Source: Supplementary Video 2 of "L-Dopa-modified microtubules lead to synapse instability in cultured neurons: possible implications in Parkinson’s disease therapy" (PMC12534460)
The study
L-Dopa, the main Parkinson's disease drug, is a tyrosine analog that the enzyme TTL can add to the end of α-tubulin in place of tyrosine. The authors use cultured mouse hippocampal neurons to test whether this affects microtubules, dendritic spines and synapses.

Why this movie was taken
It is the L-Dopa-treated wild-type example, to be compared with a vehicle-treated wild-type neuron and with TTL knockout neurons. It shows a dendritic segment at 18 days in vitro, filmed after 1 h in L-Dopa (0.4 mM in the figure legend, 4 mM in the imaging methods). LifeAct-RFP (magenta) labels actin, enriched in dendritic spines; EB3-YFP marks the plus ends of growing microtubules. Upper panel: both markers, EB3 in green. Lower panel: EB3 alone, gray. Spinning-disk confocal, maximum projection of 4 planes 0.7 µm apart, one frame every 5 s for 5 min; printed clock in min:s. Scale bar 5 µm. Any arrows are the authors' annotations.

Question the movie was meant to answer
How do growing microtubule ends behave in this dendrite, and do any enter spines during the 5 min?

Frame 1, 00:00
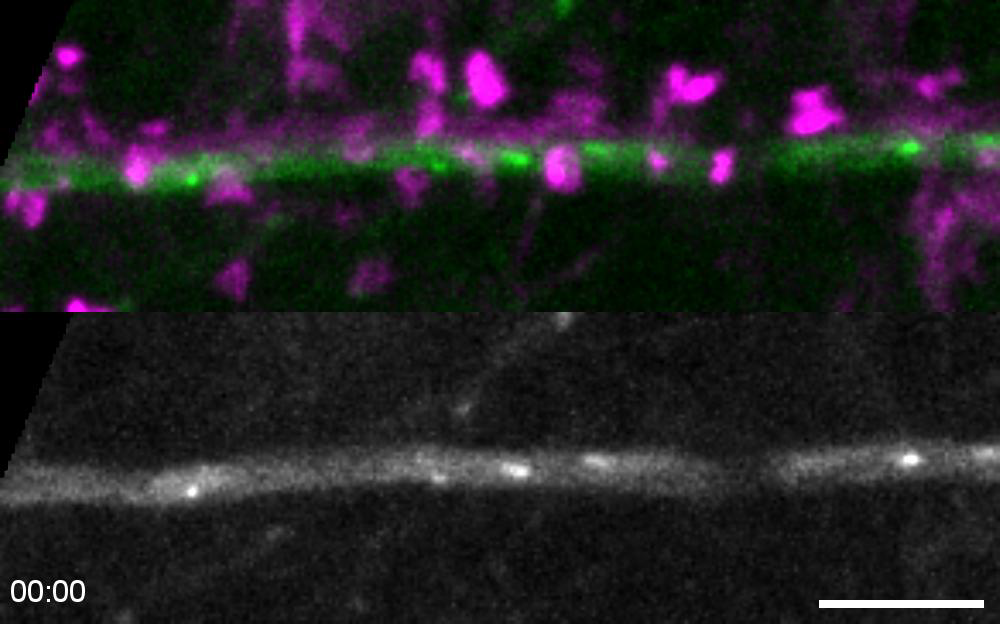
This dendrite carries a bundle of microtubules along its shaft and actin-rich spines, the postsynaptic sites for most excitatory input, on its sides. EB3 binds the freshly added tubulin at a growing plus end and falls off when growth stops, so each comet marks one microtubule elongating now, while stable microtubules go largely unmarked. In other hippocampal neurons, dendritic microtubules point both ways, and a few dynamic ones briefly enter spines, affecting their actin and cargo delivery. These dynamic microtubules are mostly tyrosinated, and the terminal tyrosine is read by plus-end proteins and motors. If TTL adds L-Dopa instead, growth or spine entry might change; this cell has had one hour of drug.

Microtubules are still growing: about half a dozen compact EB3 accumulations stand out from the diffuse EB3 in the shaft. LifeAct concentrates in spine-like heads on both flanks; those overlying the shaft probably project toward or away from the viewer. No comet clearly occupies a spine. A faint EB3 spot near one bright head lies along a thin process, probably a crossing neurite, so it is not evidence of entry. The EB3-poor stretch of shaft may reflect local depletion or dendrite leaving the imaged planes. Direction and speed need later frames.

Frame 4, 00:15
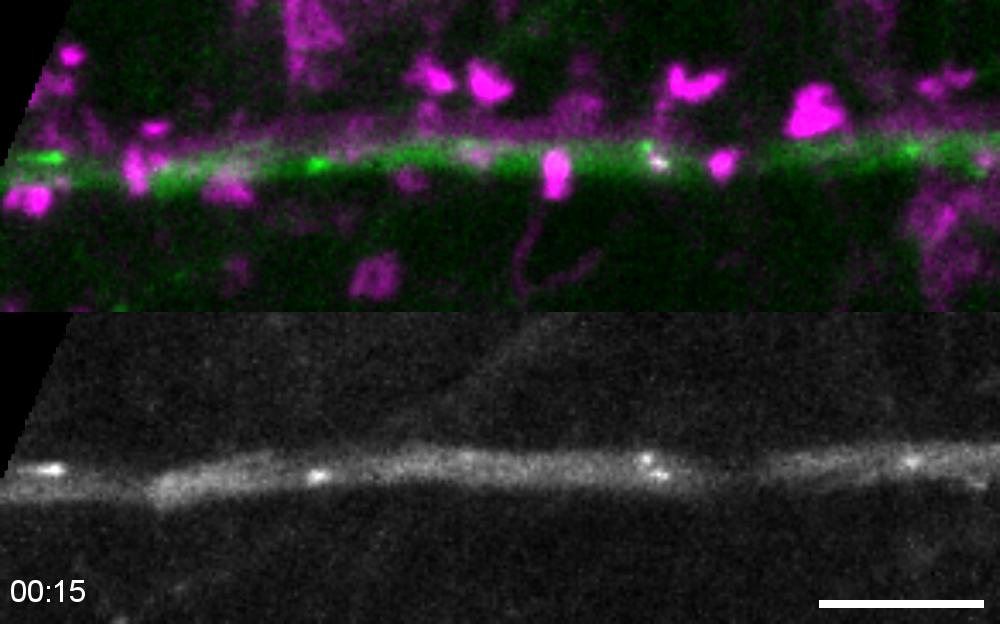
Microtubules of opposite orientation are growing along this shaft, the mixed polarity expected of a dendrite. In the middle of the segment, one EB3 comet advances in one direction while two others advance the opposite way, passing within the same stretch of shaft. The clearest tracks cover about 4 µm in 15 s, near 0.25 to 0.3 µm/s, so after an hour of L-Dopa these plus ends still elongate briskly; whether that rate is altered needs the vehicle cell. Some comets fade or vanish while new ones appear, consistent with growth ending or with ends leaving the imaged planes.

No spine is clearly invaded. One comet now coincides with a small actin-rich spot over the shaft, but it arrived along the shaft, so it is probably passing beneath. An EB3 spot shifts along the thin crossing process and then disappears, supporting its reading as another neurite. Spine heads change shape modestly, probably through ongoing actin turnover.

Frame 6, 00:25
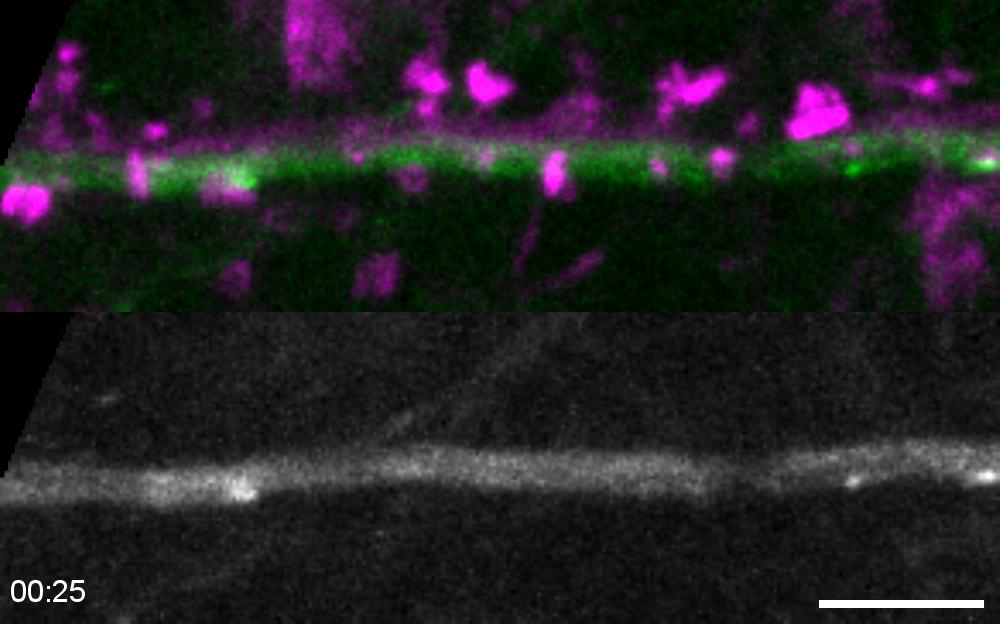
Individual growth episodes are ending or leaving view while others continue. One plus end advances about 1.7 µm in 5 s, roughly 0.34 µm/s, then disappears by 00:25 on reaching a thinner stretch of shaft, probably by pausing, undergoing catastrophe or leaving the imaged planes. Two other microtubules grow the opposite way at about 0.17 to 0.25 µm/s, so plus-end speed varies within this one dendrite.

One of these slower comets meets a fainter one coming toward it, and their EB3 merges into a brighter cluster beside an actin-rich patch on the shaft's flank. This is probably two ends overlapping within the shaft; a microtubule turning into a spine neck would need EB3 to extend outward, which it does not.

The small actin spot that coincided with a comet at 00:15 persists without EB3, favouring passage beneath it. A faint EB3 spot moving off the shaft probably belongs to another thin neurite. No spine entry is evident.

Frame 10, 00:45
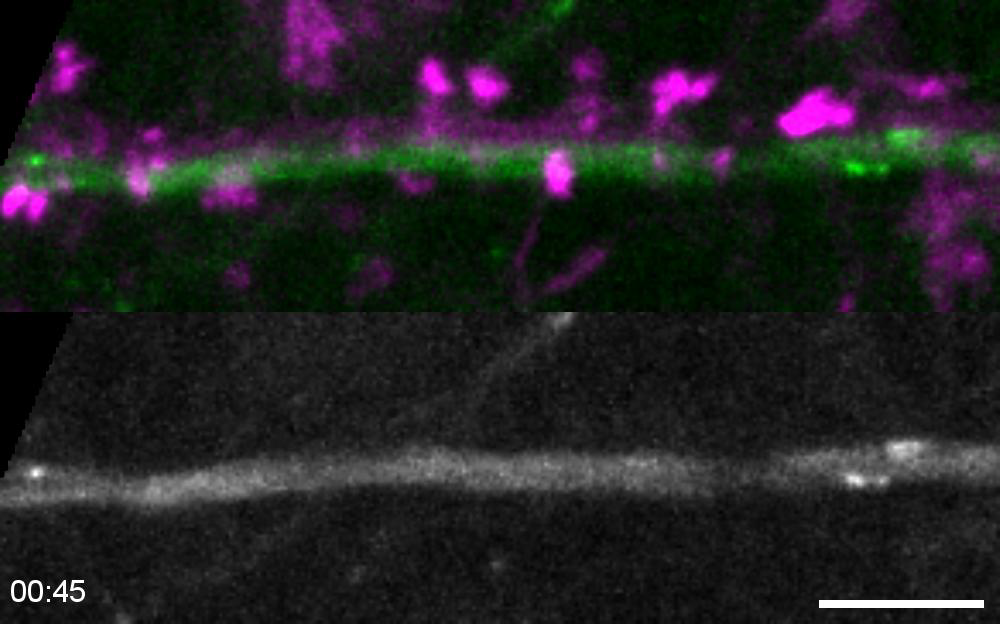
Microtubules keep growing both ways inside the shaft, and one slows sharply before its EB3 is lost. The cluster at 00:25 resolves as expected for ends passing in the shaft: one comet leaves at about 0.33 µm/s, then slows to roughly 0.16 and 0.08 µm/s beside a small actin-rich spot, and is gone by 00:45. As it slows, its EB3 bulges slightly past the shaft edge. This could be a brief probe into the base of a short spine, but an end stalling where the shaft narrows explains it as well; without EB3 in a resolved neck or head, I would not count it as entry.

Below the largest spine, two oppositely moving comets converge and overlap at 00:35, and a comet continues onward; afterwards identities are ambiguous. None turns into that spine, although its actin head becomes more elongated, so this remodelling shows no sign of needing microtubule entry. EB3 advancing along the thin process away from the shaft strengthens its reading as a separate neurite.

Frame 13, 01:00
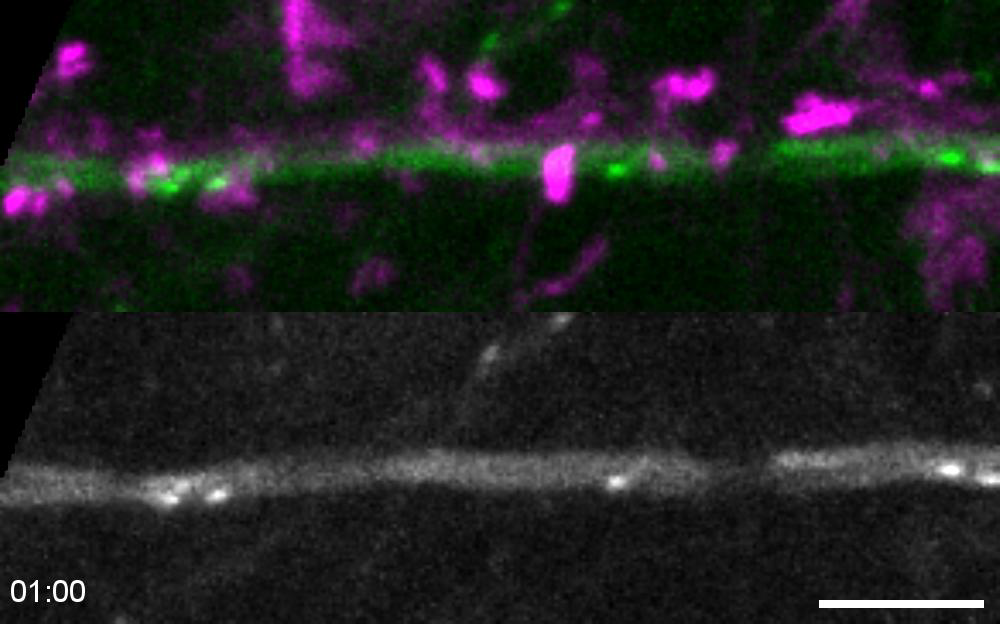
Plus ends growing in opposite directions are using the same shaft but staying inside it. Near the largest spine, two microtubules elongate in tandem, about 1 µm apart, each covering roughly 3 µm in 15 s (about 0.2 µm/s). On the opposite flank, a single plus end grows the other way at 0.2 to 0.3 µm/s. It passes directly beneath that spine's actin-rich head without turning in, then its EB3 fades near the thin, EB3-poor stretch. An earlier comet was lost there too, so growth may tend to end at this site, though ends could also leave the imaged planes.

At the opposite end of the segment, EB3 appears at the shaft edge beside actin patches, then advances along the shaft at about 0.16 µm/s, favouring passage over entry. Another comet there is ambiguous. A new one appears mid-shaft by 01:00, probably through rescue, nucleation or entry into view.

EB3 passing between two spine heads follows the thin crossing process at about 0.3 µm/s, so it is not spine entry.

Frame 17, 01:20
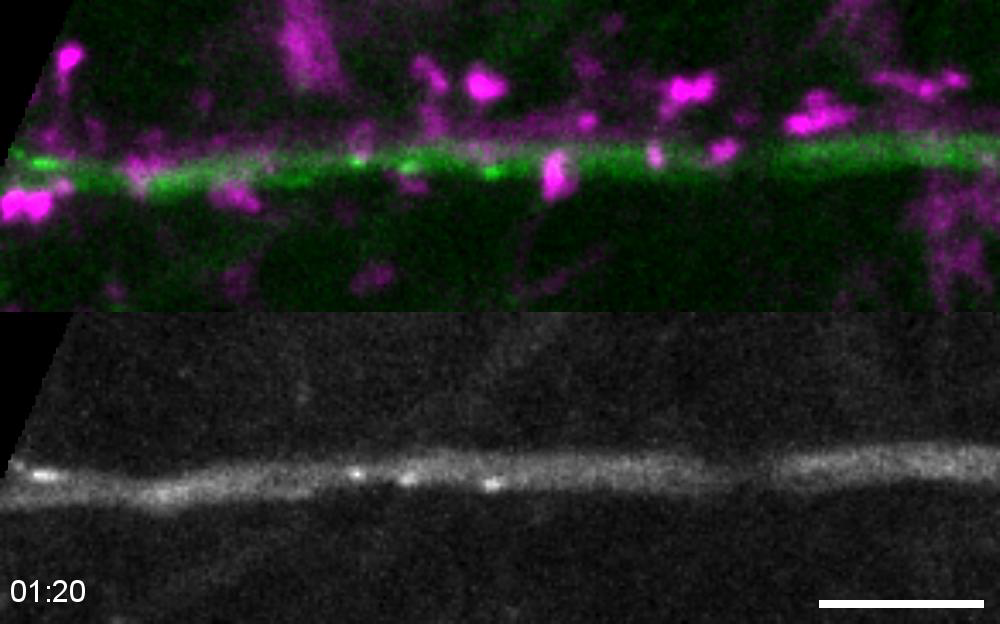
Plus ends keep growing through the shaft in both directions, and this interval gives a clear test of apparent spine contact. One comet overlaps the bright actin-rich head lying over the mid-shaft at 01:05, then emerges on its far side still moving along the shaft. It covers about 5 µm in 15 s, easing from nearly 0.4 to 0.3 µm/s. Overlap in the projection therefore meant passage beneath the head. A second comet appears beside that spine at 01:10 and follows more slowly, near 0.15 µm/s, so speed differs between ends in the same stretch.

Growing oppositely, one comet advances at 0.2 to 0.3 µm/s and apparently slows abruptly by 01:20 as the leading comet nears it, though the two could have swapped places. Another skirts the base of a flank spine at about 0.2 µm/s, then its EB3 fades, probably as growth ends. The end region beyond the thin stretch has lost its distinct comets, at least one by leaving the field. No spine is entered.

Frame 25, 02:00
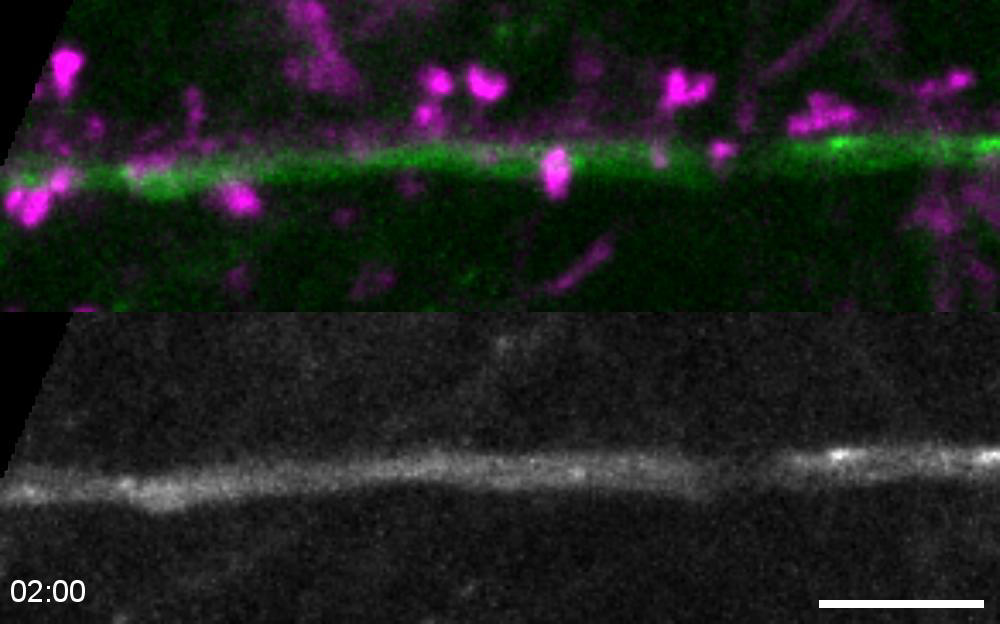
Microtubule growth is shifting along this dendrite: the mid-shaft comets mostly end or move out, while growth resumes beyond the thin stretch. There, two plus ends advance in succession along the same shaft edge toward that stretch, at about 0.2 and 0.25 µm/s, perhaps guided by a shared bundle. The first passes under the broad actin-rich spine and the second is beneath it at 02:00; neither turns in. A comet growing the opposite way nears the thin stretch at about 0.2 µm/s. EB3 at its far border at 01:55 could be this end having crossed or, fitting the speeds as well, the first end arriving, so whether growth stops here stays unsettled.

One comet looks like a spine entry but is more likely passing. It runs along the shaft edge at 0.3 µm/s, abuts a flank spine's actin head at 01:45 and overlaps its shaft-facing side at 01:50. Weaker EB3 then lies about 1.4 µm farther along the same edge at 01:55, where that speed would place it, and none is resolved deeper in the head. Near the segment's other flank, EB3 stands just outside the shaft at 01:50 for a single frame, with no actin head resolved there.

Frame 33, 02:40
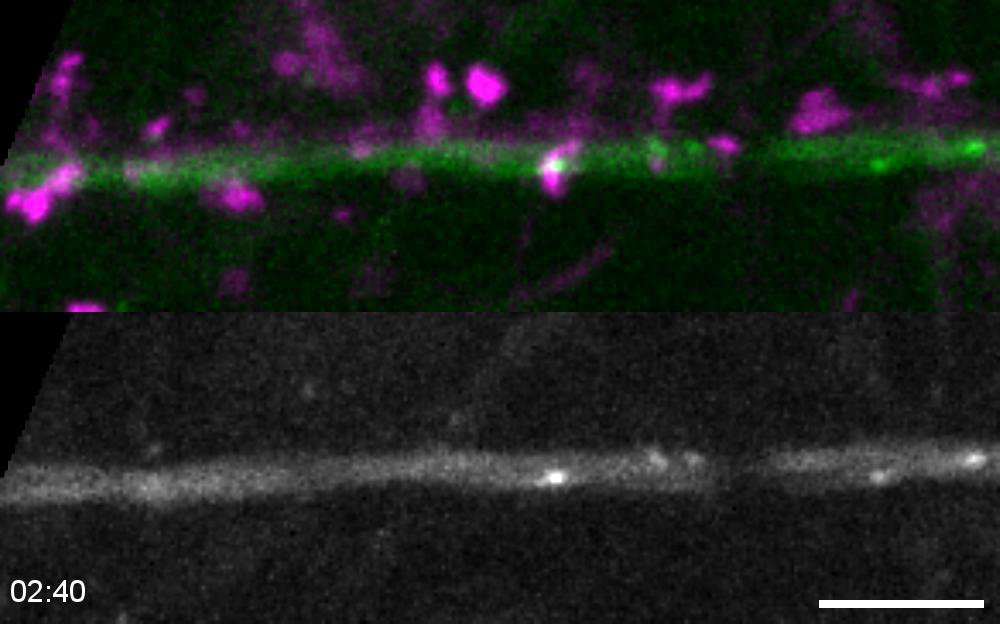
Microtubule growth continues both ways, and ends now stop at the thin stretch from either side. The end that had passed the broad flank spine reaches the far border at about 0.3 µm/s, nearly stalls by 02:15 and loses its EB3 by 02:25. The next follows the same edge, slowing from nearly 0.4 to about 0.15 µm/s, passes beneath that spine without turning in and reaches the same border at 02:30 before its EB3 is lost. From the other side, an end arrives at about 0.35 µm/s, stalls at the near border with its EB3 jutting slightly past the shaft, and is gone by 02:40. Pausing or catastrophe would explain this; a shaft dipping out of the imaged planes would also slow and hide ends. Farther along, two ends apparently converge at 02:35 and separate again.

Two opposing ends meet beneath the bright mid-shaft head at 02:40, so that EB3 probably lies in the shaft. The better entry candidate is faint EB3 that stands just clear of the shaft at 02:25, almost fades, and at 02:40 touches the lower side of a small actin-rich flank spine. At the opposite shaft edge, EB3 juts out at 02:20 for one frame, with no spine resolved there.

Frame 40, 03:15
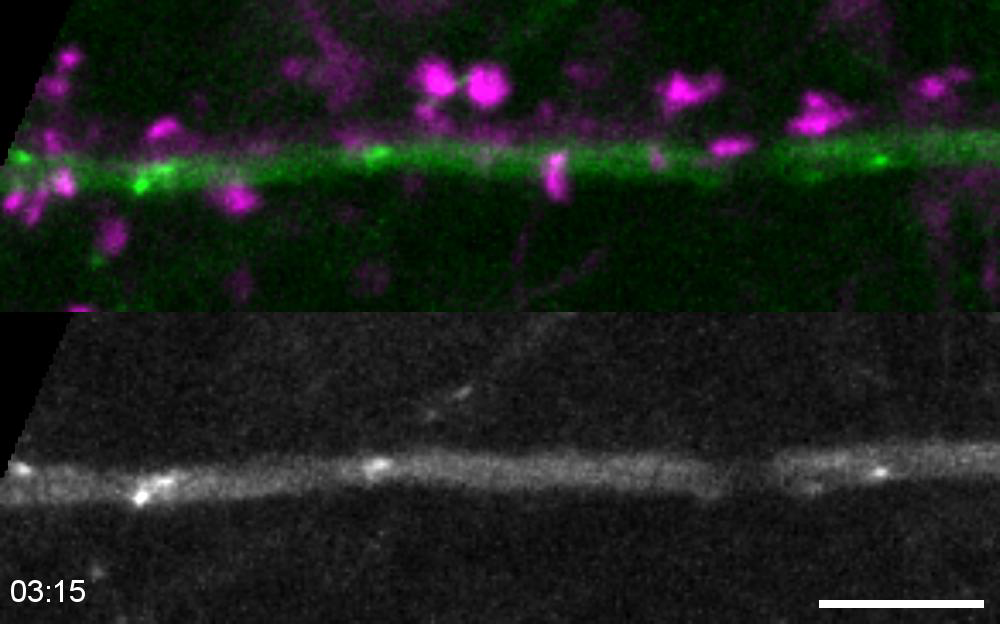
Microtubule growth drops out of the middle of the segment and resumes toward both ends, still in both directions. The EB3 over the bright mid-shaft head at 02:40 resolves into two ends leaving in opposite directions along the shaft at about 0.25 µm/s, confirming passage beneath that head. The one nearing the thin stretch is lost by 03:00.

The fainter off-shaft EB3 now overlies the small actin-rich spine at 02:45 and 02:50, weakens nearer the shaft at 02:55 and is gone by 03:00. It moved only about 0.5 µm after clearing the shaft at 02:25, so this is plausibly a slow or stalled visit to that spine. Leakage from the actin label is unlikely, because the head is brighter by 03:15 yet holds no EB3 spot.

From 03:05, two opposing ends converge at only 0.1 to 0.15 µm/s and overlap at 03:15 opposite the same spine, without turning in. Elsewhere, an end speeds up from about 0.16 to 0.27 µm/s. EB3 reappears at the thin stretch's far border by 03:10 and advances away, so growth can begin, or ends can emerge, there.

EB3 travels down the crossing process, as expected of a separate neurite. Another EB3 spot, about 2 µm beyond the shaft edge, stays almost stationary beside a brightening actin patch; no neck links it to this dendrite.

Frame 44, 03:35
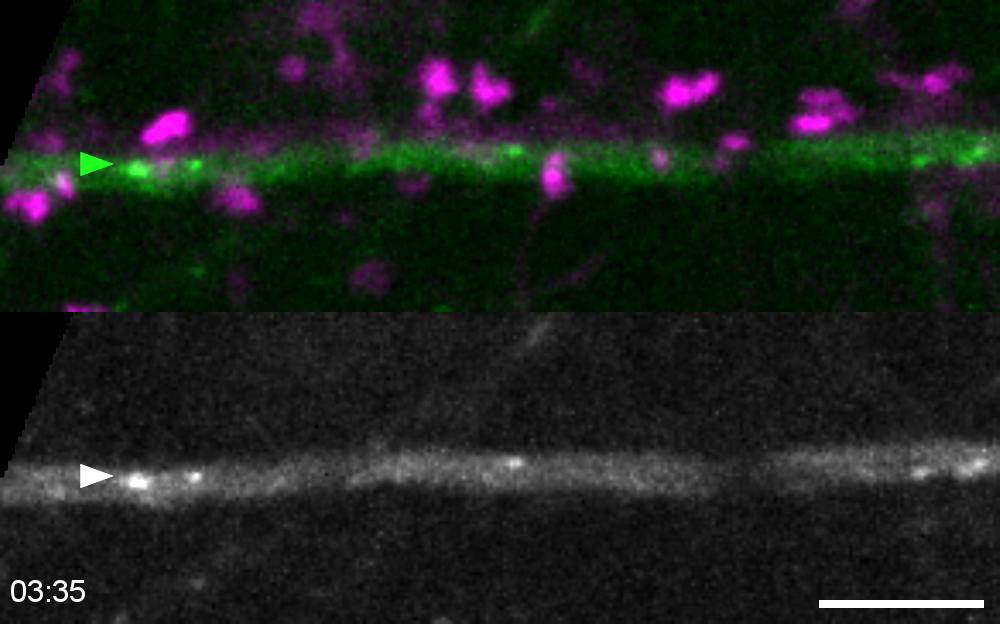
A growing plus end has come alongside a remodelling spine, the most promising approach so far, though it has not entered. This is the end the authors mark at 03:35. Its bright comet came in from the near end of the segment along the shaft edge on that spine's side at a steady 0.2 µm/s, then slowed to about 0.1 µm/s beside the spine. The spine's actin head was already enlarging before the comet reached it, so contact with this end cannot have started the change. The slowing could be capture or deflection near the spine base, or simply variable growth; EB3 is still within the shaft. A second EB3 spot lies just beyond, of uncertain origin.

The two overlapped ends seen here at 03:15 lost their EB3 within five seconds, probably by catastrophe or pausing. Past the thin stretch, two plus ends advance away from it in tandem, speeding up to about 0.2 µm/s after a slow start.

The off-shaft EB3 spot and its neighbouring actin patch both disappear, better explained by a separate process leaving focus than by spine entry.

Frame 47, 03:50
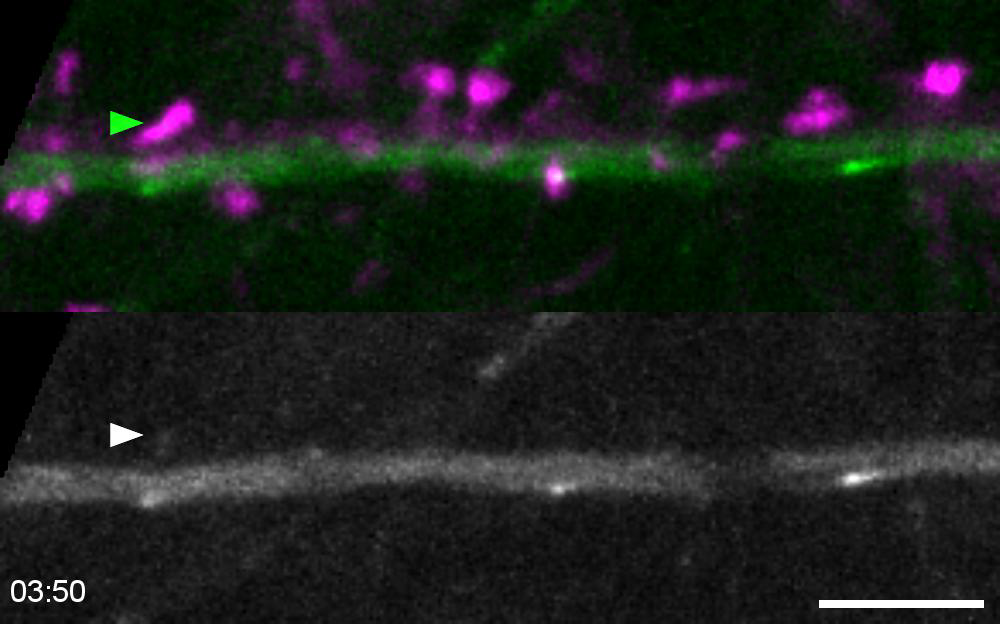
A growing microtubule end probably enters a spine here, the first convincing case. From the shaft, the EB3 tracked by the authors' arrow breaks past the edge at 03:40, lies over the lower part of the adjacent spine's actin-rich head at 03:45, and by 03:50 is faint but deeper within it. It covers about 1.4 µm in 15 s (about 0.1 µm/s), slower than most shaft growth, perhaps because the actin-rich neck resists or guides it. The head stretches along the same axis, but it was already remodelling beforehand, so cause and effect remain open. The spot is much dimmer than the bright comet at 03:35. EB3 also continues along the shaft, so that comet may have passed by while another end entered.

Elsewhere, a plus end grows toward the thin stretch at about 0.34 µm/s. Another, advancing at 0.15 µm/s along the mid-shaft edge, now overlaps the mid-shaft spine head, under which earlier ends passed; it is probably passing too.

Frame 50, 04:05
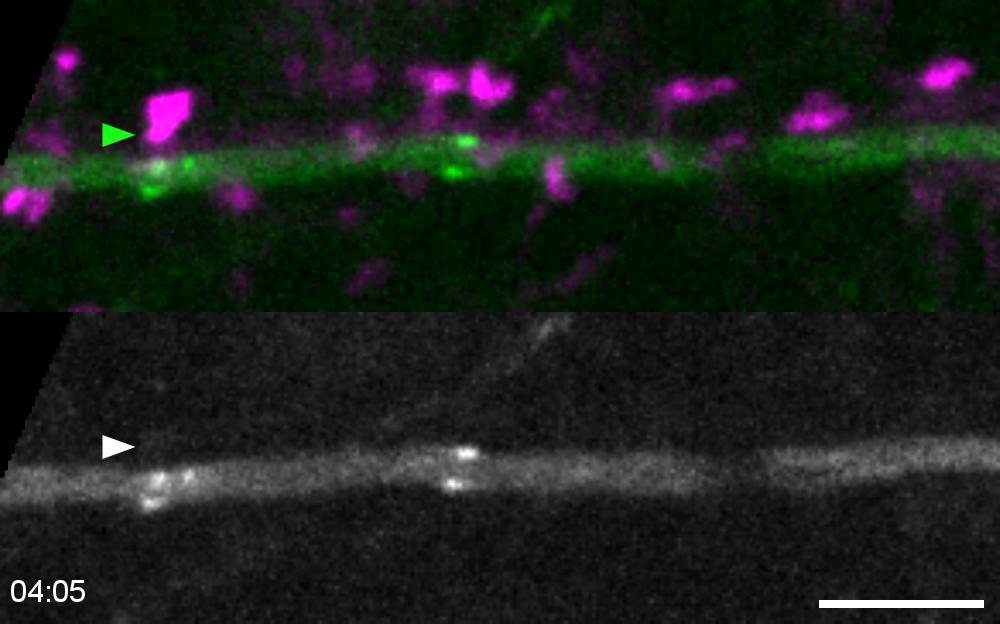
The probable spine entry is brief: by 03:55 no clear EB3 spot remains in the spine head, and none returns there by 04:05. The end probably paused or underwent catastrophe; a shrinking microtubule carries no EB3, so its retreat would be invisible. The actin head keeps enlarging after EB3 is lost: it broadens into a block covering about 60% more area at 04:05 than at 03:50. Remodelling therefore does not require continued growth inside, though a delayed effect of the visit is possible. In other hippocampal neurons, single microtubule entries are followed by rapid spine enlargement (PMC3214068). Several EB3 spots gather in the shaft at the spine's base by 04:05, perhaps because ends slow or restart there, but their identities cannot be followed reliably.

The comet that overlapped the mid-shaft spine head moves on at 0.2 to 0.24 µm/s, confirming passage. An opposing end advances along the other shaft edge at about 0.3 µm/s, and they pass side by side at 04:05, consistent with separate tracks of opposite polarity. Another end slows from 0.27 to about 0.13 µm/s and loses its EB3 at the thin stretch's far border, strengthening the case for a recurrent site of growth arrest.

